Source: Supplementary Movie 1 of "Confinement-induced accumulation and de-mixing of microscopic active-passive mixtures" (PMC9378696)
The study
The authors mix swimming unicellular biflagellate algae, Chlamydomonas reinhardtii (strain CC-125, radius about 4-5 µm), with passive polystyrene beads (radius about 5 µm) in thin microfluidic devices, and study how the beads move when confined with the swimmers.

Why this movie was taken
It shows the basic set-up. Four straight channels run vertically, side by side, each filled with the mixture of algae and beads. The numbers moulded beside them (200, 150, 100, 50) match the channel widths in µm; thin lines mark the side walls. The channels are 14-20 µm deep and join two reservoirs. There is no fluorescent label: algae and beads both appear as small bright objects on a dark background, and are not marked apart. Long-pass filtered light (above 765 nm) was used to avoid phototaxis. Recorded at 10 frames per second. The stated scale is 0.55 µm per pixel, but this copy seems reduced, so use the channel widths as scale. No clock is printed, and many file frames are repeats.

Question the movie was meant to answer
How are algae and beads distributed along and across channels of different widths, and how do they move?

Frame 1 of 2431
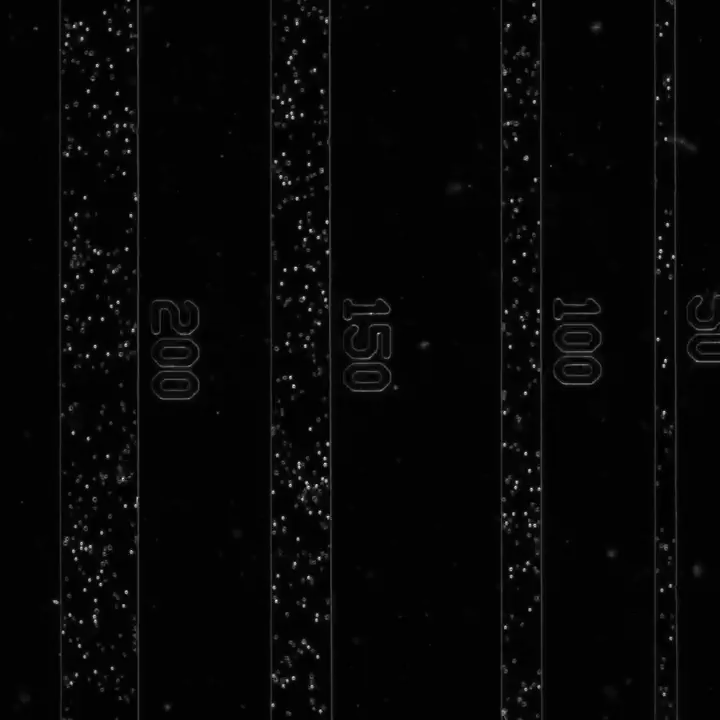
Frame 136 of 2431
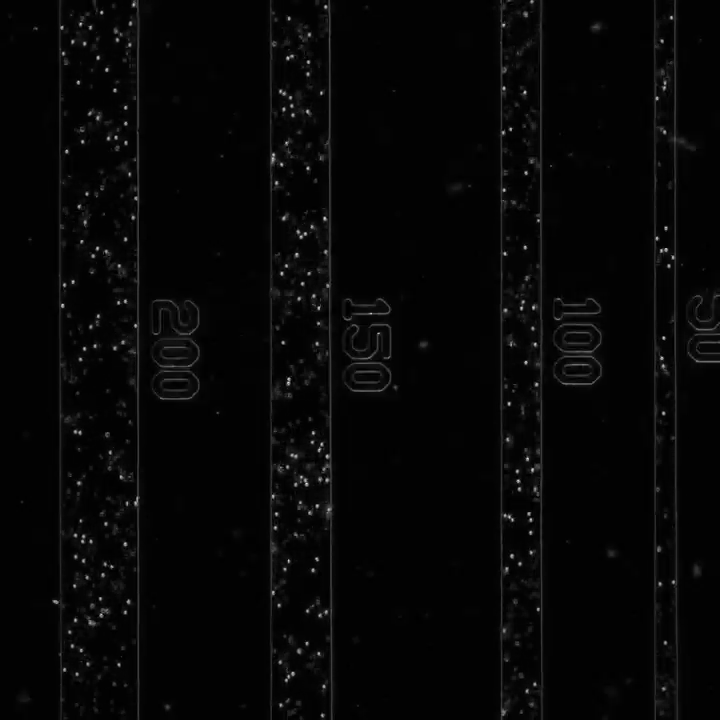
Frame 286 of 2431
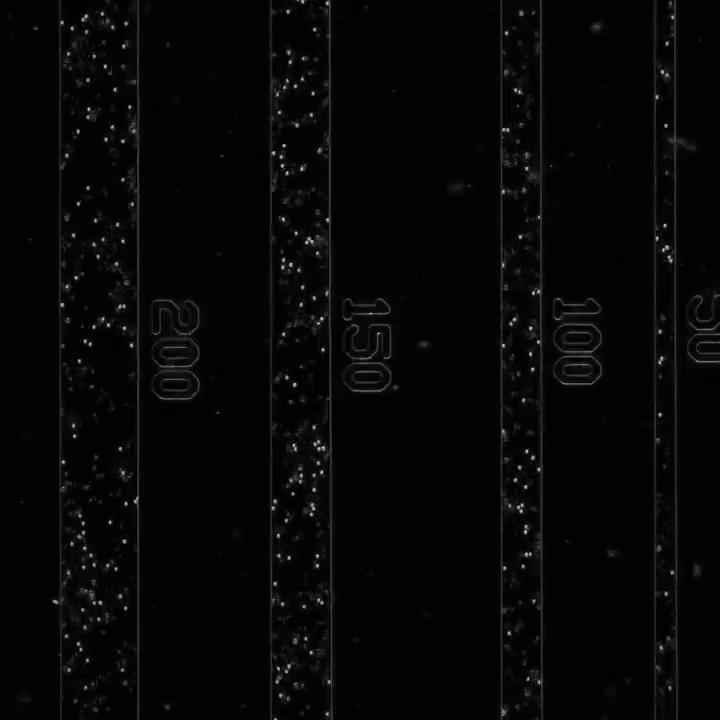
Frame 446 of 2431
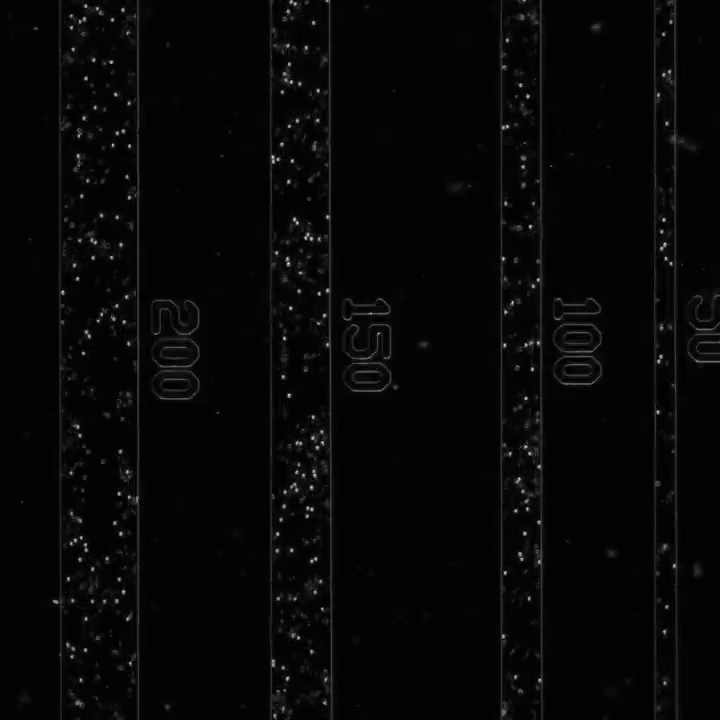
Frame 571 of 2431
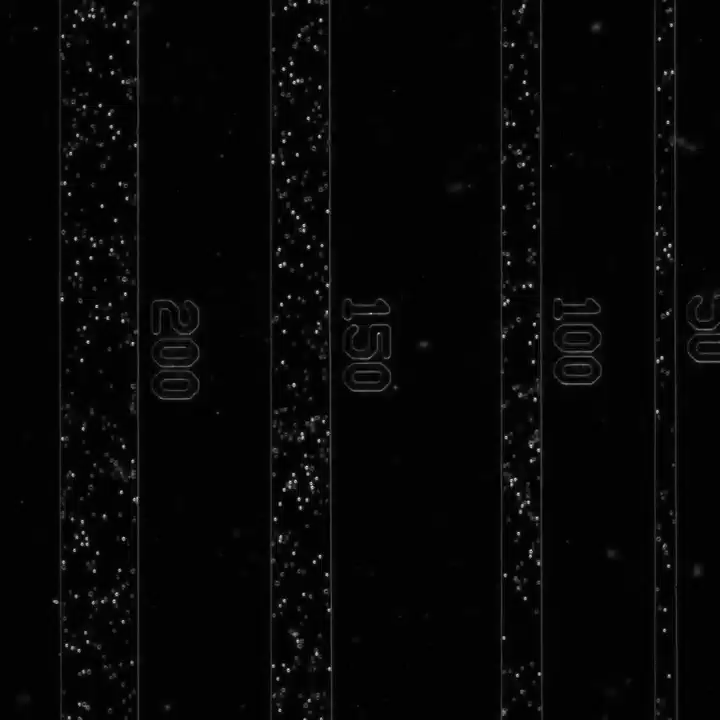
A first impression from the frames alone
Beads are scarce where swimmers are densest near the walls, so the two cross-channel profiles are opposed. The notes find swimmers about 1.3-1.7 times denser 6-16 µm from the walls, and beads somewhat scarce at 10-15 µm. These bands overlap. Frequent carries by wall-following cells could empty this band of beads, and the displaced beads could collect either against the wall itself or further inside. The notes reject a broad wall layer, but a thin population in wall contact could be lost in the bright wall line. The bead profile may therefore be non-monotonic, set by where swimmers move and not by attraction to the wall.

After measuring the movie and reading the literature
Beads hug walls but avoid the swimmers' lane
In straight channels shared with swimming algae, 10 µm beads collect in a thin layer touching the side walls and are scarce about 8-16 µm from the wall, overlapping the lane where algae are densest; this is the source paper's own main result.

First, what is missing or went against the claim. There is no immotile-cell control, so the cause is not tested here. In Movie 4 (smaller beads, circular chamber) the contact peak is present but the dip is not, in a count partly contaminated by cell rings. Swimmer-free Movie 5 has no strong contact peak but does have a shallow edge deficit.

In Movie 1 the reader's pattern is real. Brightness separates beads from cells. On 8 of 8 walls, the time-averaged bead profile has a thin peak one radius from the wall, then a minimum of 0.41-0.71 of core density within 8-16 µm, then recovery. The dip is below core in 57 of 64 wall-blocks; contact density exceeds the dip in 55 of 64, but exceeds core in only 38 of 64, so the contact layer fluctuates. Injected beads are recovered at 90-99% at every distance and most near-wall beads are not immobile. Algae form a band peaking at 7-11 µm, which overlaps the dip but is offset from it by about one pixel. Movie 2 repeats the pattern clearly; Movie 3 agrees with very few beads.

The suggested mechanism is half right. From 9-12 µm, beads move inward on average in 4 of 4 channels, and large moves near the wall run mainly along it. But large moves are rarer at the wall in 4 of 4 channels and no commoner in the depleted band. More frequent carries therefore do not empty the band; direction and reach of carries fit better. Wall reflection and the rise of mobility away from the wall also contribute to the mean inward displacement, and the time step is unknown.

The source paper states all of this as its central result: bead peak at 5.9 µm, depletion at 10-20 µm, and the match to the algal peak. It plots bead profiles for four widths, overlays algae and beads, repeats it in circles and shows a uniform swimmer-free control. Its simulations show that encounter rate hardly matters and that removing the position-dependent jump anisotropy removes the dip; the supplement gives the jump lengths behind this.

The published algal peak is at 13-15 µm, farther out than mine; in this reduced copy I would not build on it.

Verdict: the observation is confirmed for 10 µm beads in these straight channels, the outcome is read correctly, the emphasis on carry frequency is not supported, and nothing is new beyond the source paper.

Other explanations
1. Detection or wall-line artefact. For: beads about 4 pixels wide, heavy compression. Against: flat injection recovery on 8 of 8 walls; repeats at much finer scale in Movie 2. Likelihood <0.03.
2. Beads sticking to walls make the peak. For: persistent sites hold 17% of near-wall detections in the 100 µm channel and 32% of contact detections in Movie 2; the peak fluctuates strongly between blocks. Against: 83-100% of near-wall detections in Movie 1 are at transient sites; without persistent sites Movie 2 still has 0.68 per µm against 0.09 in the core. Cannot explain the dip. Likelihood 0.06 as main cause of the peak.
3. Volume exclusion by the cell band. For: overlapping bands. Against (inference): cell pixel occupancy rises only from about 5-6% to 7-10%, though this understates the space a swimming cell clears. Likelihood 0.05.
4. More frequent carries in the dense band. Against: large-move share not raised there in 4 of 4 channels; the paper's rate falls towards the wall. Likelihood 0.05.
5. Initial loading left an edge deficit. For: Movie 5 shows a shallow one. Against: dip in 57 of 64 wall-blocks over the movie, and a uniform profile in the paper's straight control. Likelihood 0.05.

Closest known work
PMC9378696 (opened, the source) is nearest: same organism, beads, channels, profiles and mechanism. Nothing is left as new; the only mismatch is the algal peak position.
PMC4992151 (passages opened): Chlamydomonas entrain micron-sized particles in rare large jumps; smaller particles, no wall profile in the passages read.
PMC9683786 (passages opened): single Chlamydomonas in circular traps prefer an annulus at the boundary; no beads.
PMC11116446 (not opened, abstract only): simulated passive colloid in a bath of run-and-tumble swimmers.

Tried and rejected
Detection loss near walls; stuck beads as the main cause; false cells at the wall line; a cell band made by bead halos or compression (persists with beads masked, on the 82 regularly refreshed frames alone, and at three blur scales). First Movie 2 template detector fired on walls and background and was discarded; the dark-ring detector has an occasional false mark between touching beads. First Movie 5 pass had false marks on the wall; the stricter one is used. Checks failed for memory and were rerun. The Movie 4 count is contaminated by marks on cell rings and is not used as evidence for the dip.

